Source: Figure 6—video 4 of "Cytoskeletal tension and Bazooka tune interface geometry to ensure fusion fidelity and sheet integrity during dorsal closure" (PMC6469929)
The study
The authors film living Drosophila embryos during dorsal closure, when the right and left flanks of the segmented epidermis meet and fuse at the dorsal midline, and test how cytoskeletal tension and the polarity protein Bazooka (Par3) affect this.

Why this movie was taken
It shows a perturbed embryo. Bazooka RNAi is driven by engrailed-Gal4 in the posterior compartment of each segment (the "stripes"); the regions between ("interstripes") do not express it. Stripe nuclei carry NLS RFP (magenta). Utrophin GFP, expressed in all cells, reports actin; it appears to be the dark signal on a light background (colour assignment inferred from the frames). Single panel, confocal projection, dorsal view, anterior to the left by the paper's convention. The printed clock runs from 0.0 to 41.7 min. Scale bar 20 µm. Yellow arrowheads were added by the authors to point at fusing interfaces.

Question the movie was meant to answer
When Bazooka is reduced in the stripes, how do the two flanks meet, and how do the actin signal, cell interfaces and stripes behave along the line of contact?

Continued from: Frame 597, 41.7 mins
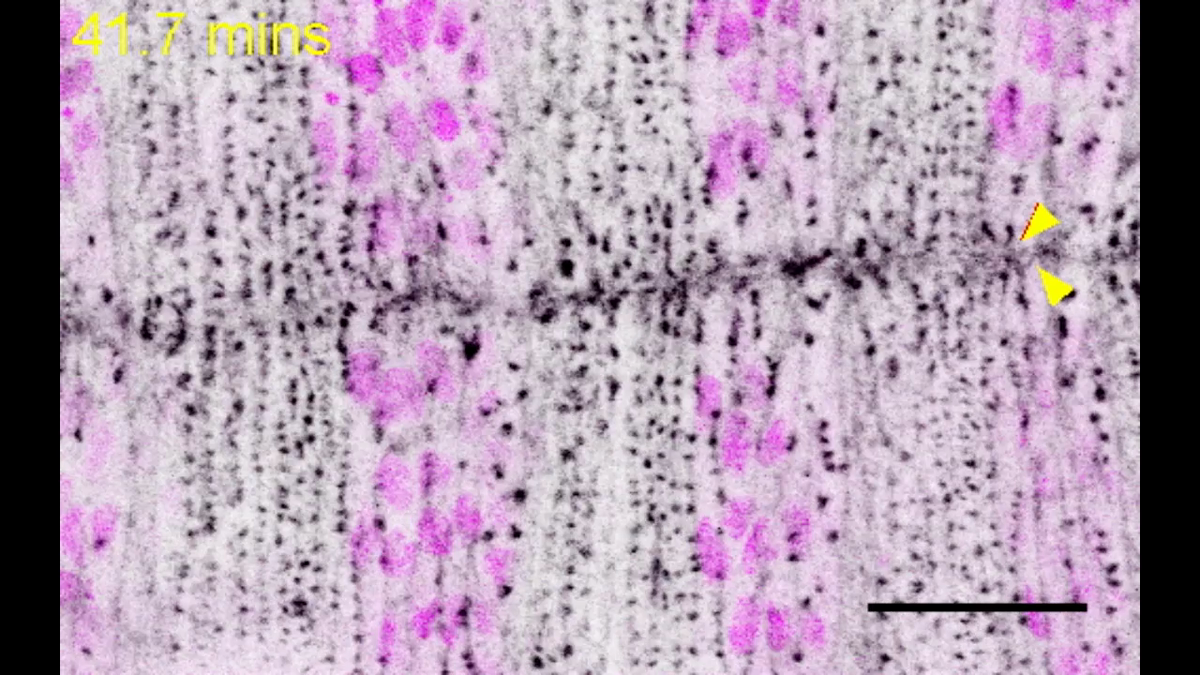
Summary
In dorsal closure, amnioserosa contraction and leading-edge actomyosin draw the flanks together, and protrusive leading cells then match and join them. Here actin-rich edges bordered an opening about 14 µm wide at 0.0 min, across both Bazooka-depleted stripes and interstripes. Zipping was uneven: the canthus moved slowly through the second stripe until about 5 min, then jumped 13-14 µm by 7.5 min as the next interstripe met along most of its length. Contact entered the third stripe by 9.6 min, probably bridged ahead of the canthus by 13.5 min, and closed the last clear pocket by about 17.4 min. The fourth stripe's midline stayed pale until about 38 min.

Remodelling lagged behind contact. The authors marked fusing interfaces in or beside the first stripe (15.9-22.2 min), the second (27.9-34.8 min) and the fourth (39.9-41.7 min). The actin band became clumps, beads and strokes but did not clear. An abrupt paling of the whole seam at 21.0 min is probably a depth change.

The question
Partly answered. With Bazooka reduced in stripes, the flanks still meet, and opposite stripes stay roughly in register, most clearly the second. Leading-edge actin persists, frays around contact, and becomes an uneven, clumpy seam. In the first two stripes it lost only about half its strength between 20.7 and 41.7 min, part of that in the depth step. In the authors' control embryos of the same markers, dense seams lost roughly two-thirds to nine-tenths within about 14 min. Actin clearance therefore looks slow here. Interstripes kept a seam too, except the rear of the one behind the first stripe, so the delay does not follow Bazooka status cell by cell. Single embryos imaged at different depths limit the comparison.

Normal fusion turns end-on contacts into a zigzag junction along the midline, on which interlocked cells of the two flanks end and where Bazooka appears. I saw no such zigzag here: the seam stayed smooth, beaded or clumpy. Impaired interlocking is the likely reading, but Utrophin does not show membranes, so it is not proven.

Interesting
1. Interstripe edges became nearly parallel and then met almost together (5.1-7.5 min). Many cells may be bridging the gap at once. The pattern is clear, the mechanism uncertain. Faster, deeper imaging of mosaically labelled protrusions, with local ablation of cable or amnioserosa, would test it.

2. Marked remodelling in the second stripe began about 26-28 min after contact there, and a smooth actin line, bowed toward one flank, still lay on that seam at 41.7 min. Bazooka may be needed to release cable actin so that cells can interlock. My confidence is good for the timing and moderate for the cause. Tracking E-cadherin interfaces in several control and knockdown embryos would test it.

3. A persistent clump near the first stripe opened into a beaded ring about 4 µm across (37.2-41.7 min). It could outline a small apical surface or an unhealed defect. The ring is clear, its identity uncertain. Membrane and E-cadherin imaging in depth, followed for longer, would distinguish these.

